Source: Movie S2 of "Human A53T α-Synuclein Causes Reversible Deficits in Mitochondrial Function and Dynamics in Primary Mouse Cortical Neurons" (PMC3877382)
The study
The authors culture cortical neurons from embryonic day 16 mice that carry human A53T mutant α-synuclein (a mutation linked to familial Parkinson's disease) under the prion promoter, and from wild-type littermates. They compare the transport, shape, membrane potential and respiration of mitochondria, and test the effect of rapamycin.

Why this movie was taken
It is the A53T member of a set of three; the companions show a wild-type axon and an A53T axon treated with rapamycin. One axon is filmed live at 37 °C by confocal microscopy. The single greyscale channel shows mitochondria, labelled according to the text by transfected DsRed-mito; bright objects are mitochondria and the axon itself is not labelled. The culture is probably 7 days in vitro, and the caption mentions no drug. There are 101 frames, one every 8 s (about 13 min in total), in a single panel. No scale bar or clock is visible in the first and last frames, and the direction of the cell body is not stated.

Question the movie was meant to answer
Do the mitochondria along this axon change position over the recording, and if so which ones, how far and in what manner?

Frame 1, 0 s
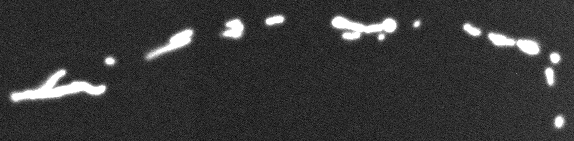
This axon carries a string of separate mitochondria, which DsRed-mito makes visible while the axon shaft itself stays dark. Mitochondria supply ATP and buffer calcium locally. From work in other neurons, kinesin-1 carries them outward and dynein carries them back along microtubules, through Miro/TRAK adaptors, while anchors such as syntaphilin hold many in place. In most cultured axons only a minority move at any time, at roughly 0.1-1 µm/s, and fission and fusion adjust their length. A53T α-synuclein binds membranes, including mitochondrial ones, and could disturb motors, tracks or the fission-fusion balance; the recording tests whether transport still runs in this axon.

At the start, the mitochondria trace a gently arched axon that turns sharply at one end, and their shapes are mixed. A long, branched form lies at the far end from the bend, a dumbbell-like one with swollen ends sits mid-axon beside smaller neighbours, and short rods and dots crowd toward the bend. Two plump mitochondria there nearly touch end to end, which could be a recent division, an approach or chance neighbours. The signal is saturated, so the branched and dumbbell forms may be several overlapping organelles. A single frame cannot show which are moving, and the cell-body side is unknown, so outward and inward travel cannot yet be told apart.

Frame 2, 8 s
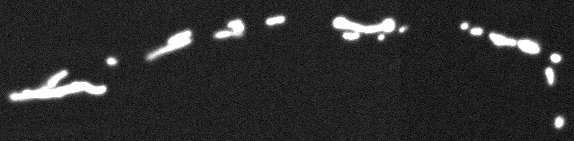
Motor-driven transport is running in this A53T axon, but only a few small mitochondria are using it. Beside the branched mitochondrion's neighbour, the lower lobe of a compact clump has slid out away from the bend as a short rod, leaving its partner in place. The dot beside the dumbbell has travelled the same way, by more than its own length, assuming it is the same organelle. Such directed steps within 8 s suggest motors pulling along microtubules rather than diffusion, but without a known cell-body side, kinesin and dynein cannot be told apart.

Near the bend, one rod has become a dot and a shorter rod, which could be fission or two touching mitochondria separating. The "branch" on the long form now shows a gap at its base, so it is probably a separate mitochondrion lying alongside. The large mitochondria, including the dumbbell and the plump pair, hold position and are probably anchored or paused.

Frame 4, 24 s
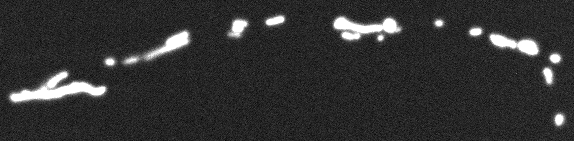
The axon's transport is carrying small mitochondria past large stationary ones, so the big organelles do not block the track. The short rod that left the clump appears at 16 s as a faint streak at the near end of the elongated mitochondrion, and by 24 s a dim rod emerges beyond its far end. The simplest reading is one organelle sliding alongside, faster in the second step, though a piece shed from the elongated mitochondrion's tail could look similar. Its dimness may be motion blur.

Near the bend, the dot that separated from its partner rod keeps going away from the bend in two successive steps, as expected of a motor-driven run; this still does not prove fission. The dot beside the dumbbell paused, then moved against its swollen end, where contact cannot be told from fusion. All three travel the same way, suggesting a shared motor direction, while the long, dumbbell and plump mitochondria remain in place, probably anchored.

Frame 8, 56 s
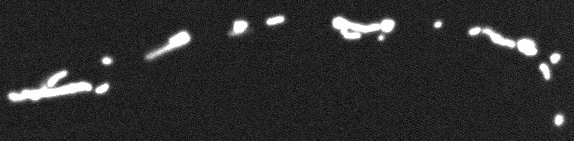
The axon carries its fast-moving mitochondrion past several stationary ones and probably out of view, while a long mitochondrion at the far end probably divides. The dim rod passes the stationary dot by 32 s as a smeared streak, as expected of a fast run. At 40 s a faint tail lies beyond the long mitochondrion's far end, then is gone, most simply the same organelle leaving. This continued run argues against the rod being a shed fragment. The clump pushes out a second lobe the same way until 48 s, but by 56 s the lobe has dimmed and faint signal shows on the clump's bend side, so this one may be turning back.

Between 32 and 40 s the long mitochondrion's bend-facing end separates as a short piece, and the gap persists. That fits Drp1-type fission, although two touching mitochondria parting could look the same.

Near the bend, one of the plump pair lengthens and thins toward its neighbour by 32 s, then holds, so "stationary" mitochondria still remodel. The dot that travelled to the dumbbell's end no longer shows separately; overlap or fusion could explain this. Another dot under the shaft, there from the start, stays put.

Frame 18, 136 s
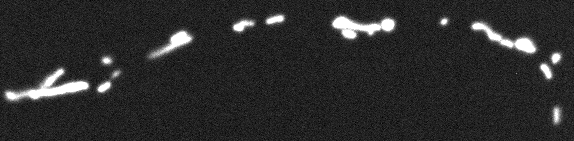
The axon now runs a small mitochondrion toward the bend, so fast transport goes both ways. The lobe that had stretched from the clump is gone by 64 s, and a short bright rod lies beyond the next resident on the bend side. It crosses part of the empty stretch as a streak at 72 s, then waits, dimmer, short of the dumbbell at 80-88 s. Most simply, one organelle reversed and ran through its partner. By 96 s it has vanished, by overlap with the dumbbell, return or leaving focus. The clump gains an arm toward the bend at 88-96 s, so a return is possible.

A finger-like piece opens alongside the elongated organelle by 88-96 s, while the runner is still visible elsewhere, so the two differ. It smears along the shaft at 120 s, and a small mitochondrion stands well beyond the tail by 128 s, probably the same one. A streak shows briefly at the far edge of view at 96 s, entering or leaving.

The long mitochondrion's far end narrows to a thin bridge without clearly severing. Near the bend, a short rod joins its neighbour end to end, as in docking or fusion. The dot near the bend creeps back toward it; the mitochondrion past the bend moves away until 96 s, then returns, lengthened. Such switches fit opposing motors or loose tethering.

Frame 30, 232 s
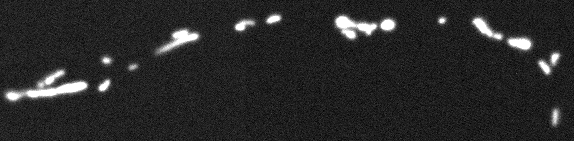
The axon's transport slows to short, reversing moves, while its large mitochondria keep remodelling nearly in place. The small mitochondrion that had passed the elongated organelle holds until about 160 s, then drifts back toward the bend in hesitant steps, so it does not repeat the earlier fast exit. Opposing motors or transient tethering could explain this. From 200 s the rod of the elongated organelle also slides toward the bend, its tail moving with its tip and exposing a short partner; these are probably two overlapping mitochondria rather than one dividing.

The long mitochondrion shows a dark gap near its middle at 160 s that fills in again by 176 s. Such quick reclosure suits two abutting or overlapping organelles better than a completed division.

Near the bend, the thin chain pulls back from the plump mitochondrion by 144 s and becomes shorter and thicker. Its tip then beads, and the plump organelle extends toward it at 216 s, but a gap remains. The bead's loose, changing connection leaves the earlier fusion unproven. The dumbbell's bend-facing end separates from its shaft by 168 s, and the gap persists, as in fission or two touching mitochondria parting. Most other residents stay put, consistent with anchoring.

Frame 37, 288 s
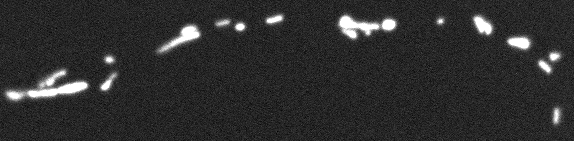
The axon's transport separates two mitochondria that had shared one clump. The thin, dim one shortens its exposed tail over its bright neighbour, appears on the far side by 256 s and is clear of it by 272 s, then pauses. The bright one stays behind as a dot. Since the dim organelle slides past intact, this looks like motor-driven passage rather than fission.

The small wandering mitochondrion disappears from its position by 240 s, just as the short piece beside the long mitochondrion gains a thin extension toward the bend. Most simply, the wanderer reversed again and docked there. The joined shape persists, but fusion cannot be told from overlap.

Near the bend, the chain's bead draws back in and the chain then folds into a compact, two-lobed form, leaving a wider gap to the plump organelle. The elongated organelle's short partner rounds up and shifts toward its tip, supporting two overlapping mitochondria. Most others hold position.

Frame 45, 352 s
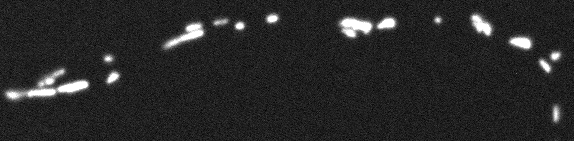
The axon carries no long-distance mitochondrial run in this interval; its mitochondria mainly reshape and make short shifts. The elongated organelle slides slightly toward the bend, and by 344 s a dark line separates it from its short partner, strengthening the case for two overlapping mitochondria.

The short piece where the wanderer probably docked keeps its thin extension until 328 s. By 344 s its body has drawn up toward the extension, leaving one compact mitochondrion nearer the bend. Moving as a unit suggests a physical link, so fusion gains some support, though tight stacking could look the same.

The dumbbell's shaft shortens and thickens by about 336 s, retreating from its separated end, which then lengthens back toward it without rejoining. The long mitochondrion's mid-length gap, seen briefly at 160 s, returns by 320 s and deepens to 352 s. Its return at the same place points to a boundary between abutting organelles, although renewed Drp1-type constriction is not excluded. The dim mitochondrion that passed its neighbour stays paused. The next rod toward the bend rounds up by 352 s, perhaps by shortening or tilting. Most others hold position, consistent with anchoring.

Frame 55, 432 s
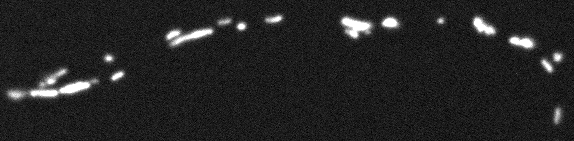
The axon releases a mitochondrion that had been parked for several minutes. The short partner on the elongated organelle stays at its bend-facing tip until 408 s, smears along its side at 416 s, and by 424 s lies intact at the opposite end, away from the bend. This abrupt run fits motor engagement or loss of a tether, and it settles that these are two mitochondria, since the elongated one stays nearly in place. So a long pause here need not mean permanent anchoring.

At the far end, the compact short mitochondrion slims by 368 s as a faint fragment appears between it and the long mitochondrion, hovers, then reaches the latter's end by 432 s. Most simply, the fragment split off or undocked, so the earlier fusion remains unproven.

The bright dot left by the former clump stays round, while the next mitochondrion toward the bend, rounded up at 352-360 s, stretches back into a rod by 424 s. A parked organelle can thus change length, or tilt, without travelling. Near the bend, the plump organelle tapers, then shows a waist at 432 s, possibly an early constriction. Most others hold position.

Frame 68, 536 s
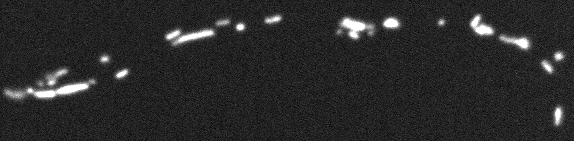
The axon exchanges material locally near the bend and probably receives a mitochondrion past it, though no long run crosses the view. The plump organelle does not divide cleanly at its waist. One lobe draws out away from the bend by 448 s, and at 456 s a thin, forked tip reaches the neighbouring chain. By 464 s the tip has drawn back and the chain carries a spur there, which becomes an extra lobe by 472-480 s. A small piece may have passed across, by undocking or fission, although the chain could merely have unfolded. The plump organelle keeps a smooth, dim tail, either a pulled tubule or a second mitochondrion sliding from overlap.

The mitochondrion past the bend doubles in total signal between 472 and 480 s, and the gain persists while its nearest neighbours do not brighten. Faint signal had shown beyond it at the edge of view at 472 s, so a second organelle most likely arrived and stacked on it or fused; a focus change seems less likely.

At the far end, the gap within the long mitochondrion closes by 464 s and reopens by 512-528 s, which favours touching, separate organelles over progressive fission. A small dot shows at its outer end at 536 s, of uncertain origin. Dim fragments flank the dumbbell more clearly. Most others hold position.

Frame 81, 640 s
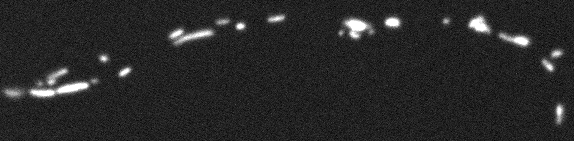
The axon remains in a quiet phase: no mitochondrion makes a long run, and the parked ones mostly flex in place. Near the bend, the hooked chain first opens into a straighter, tapered form by 568 s, then refolds from 592 s into a compact wedge by 640 s. Its location barely changes, so this looks like a flexible organelle, or two stacked ones, bending around a local tether rather than being transported.

The neighbouring plump mitochondrion keeps its dim tail throughout while its bright body elongates slightly. An attached tubule and a second, partly overlapped mitochondrion both fit, since neither separates. Nearer the bend, a round mitochondrion stretches into a short rod, perhaps by tilting.

At the far end, the small dot at the long mitochondrion's outer end no longer shows separately by 544 s, so it gives little support for shedding. The gap within the long mitochondrion deepens to about 576 s, then partly fills by 640 s. A gap that waxes and wanes points to neighbours shifting against each other rather than a division running to completion. Elsewhere, including the dumbbell and its fragments, organelles shift little, consistent with anchoring or long pauses.

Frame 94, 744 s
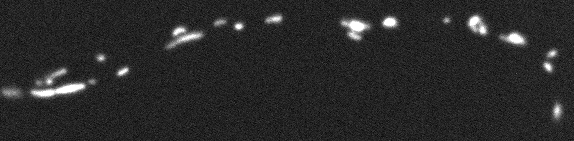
The axon resumes a longer transfer of one small mitochondrion while its large residents keep shifting locally. A dim fragment beside the dumbbell detaches by 672 s and moves away from the bend across the empty stretch, pausing there until about 704 s, then shows as a faint tail on the next resident rod at 712 s. This stop-and-go movement in one direction fits a motor-driven run. The rod looks largest at 728 s and stays slightly larger than before, so the fragment probably remains with it; docking, overlap and fusion cannot be told apart. The fragment on the dumbbell's bend-facing side also disappears, its fate unknown.

The elongated organelle creeps away from the bend, its tail extending past its short partner, which shifts slightly the other way. Their opposed sliding supports two independent mitochondria. At the far end, the gap within the long mitochondrion fills by 656 s and returns by 720 s, another cycle that favours abutting organelles.

Near the bend, the plump organelle's body moves toward its dim tail as the tail shortens, as a retracting tubule or re-overlap would look. The neighbouring wedge reopens into a curled form around a dark centre. The mitochondrion past the bend starts toward it from 736 s. Most others hold position.

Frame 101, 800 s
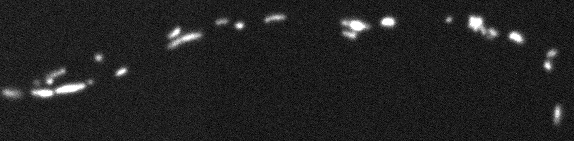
The axon ends the recording by passing material between two long-parked mitochondria near the bend. The plump organelle keeps its dim tail until 784 s. By 792 s the tail is gone, its body is shorter, and a separate dim mitochondrion lies beyond it, away from the bend. By 800 s this piece has moved on to the extended end of the curled neighbour, which has meanwhile lost its dark centre. Fission followed by a motor-driven pull could explain this, but so could a stacked second organelle sliding free, which the body's shrinkage also fits. Contact with the neighbour does not prove fusion. Either way, the tail was not a lasting part of the plump organelle.

The mitochondrion past the bend continues the approach it began at 736 s, lies closest to the bend at 752-768 s with a dimmer body leading, and by 792 s is back near where it started. This is another short reversal, and the two-part look fits two organelles travelling together. Most others hold position.

Overall, transport persists in this A53T axon but is sparse and bidirectional: a few small mitochondria travel far, while large residents mostly remodel locally. Comparison with wild type needs the companion movies.

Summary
Axonal mitochondria supply local ATP and buffer calcium. In other neurons, kinesin and dynein carry them along microtubules, anchors hold many in place, and fission and fusion adjust their length. In this A53T axon, a few small mitochondria travelled while large ones mostly stayed and remodelled. From 8 to 40 s, a small mitochondrion left a clump, passed several residents and probably exited the view. From 56 to 88 s, another left the same clump the opposite way, toward the bend, paused short of the dumbbell and was lost by 96 s. A third left the elongated organelle's side by 128 s, crept back by 232 s and probably docked at the far end by 240 s. A dim mitochondrion slid past its clump partner at 256-272 s. A long-parked partner slid along the elongated organelle at 408-424 s. Near the bend, a piece may have crossed from the plump organelle to its neighbour at 456-472 s, and the mitochondrion past the bend doubled its signal at 480 s, probably through an arrival. After a quiet phase, a fragment left the dumbbell and reached the next resident at 672-712 s. At 792-800 s, a piece moved from the plump organelle to its neighbour. Meanwhile, the long and dumbbell forms resolved into shorter units, through fission or the parting of touching mitochondria.

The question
Yes: some mitochondria change position, but most end near where they began. The longest run (8-40 s) covers roughly a third of the visible axon, if the faint streaks are one organelle. The bend-ward run (about 48-80 s) covers roughly a seventh. The dumbbell fragment crosses to the next resident (672-712 s), with a pause. The parked partner moves most of one elongated-organelle length (408-424 s). Other mitochondria creep or reverse over short distances, including the wanderer (160-232 s) and the mitochondrion past the bend (to 136 s, and 736-792 s). Movement is therefore sparse, intermittent and bidirectional. The movie answers clearly whether and how mitochondria move, but only partly which and how far: identities blur at contacts, there is no scale, and outward and inward travel cannot be distinguished. The wild-type and rapamycin companions, one axon each, show more long runs, in both directions. That agrees with reduced traffic here but cannot establish an A53T effect.

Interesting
1. Two small mitochondria left the same clump in opposite directions within a minute. Both motor directions are therefore probably available on this stretch, although most later transfers run away from the bend. Confidence is moderate for the two directions and low for any bias, with so few runs. Marking the axon's polarity with EB3 comets or an initial-segment label, across many axons, would test this.

2. A mitochondrion parked for minutes moved abruptly at 408-424 s, so parking can be reversible. Its displacement is clear; its cause is not. Local calcium or ATP change, motor recruitment or tether loss are candidates. Imaging calcium alongside mitochondria, with syntaphilin depleted or Miro made calcium-insensitive, could separate them.

3. The long and dumbbell mitochondria appear as more, shorter units by 536-800 s. This could mean net fission: in human neurons, overexpressed A53T α-synuclein shortens axonal mitochondria [PMC5506004]. However, the gap in the long one opens and closes repeatedly (160, 320-448, 512-640, 720-800 s), which suits abutting organelles. The saturated area also falls by over four fifths during the recording, as in both companions, so fading could unmask existing gaps. Confidence is moderate that gaps appear but low that they are divisions. Matrix photoactivation would test continuity; Drp1 inhibition, lower light and wild-type axons would test cause.

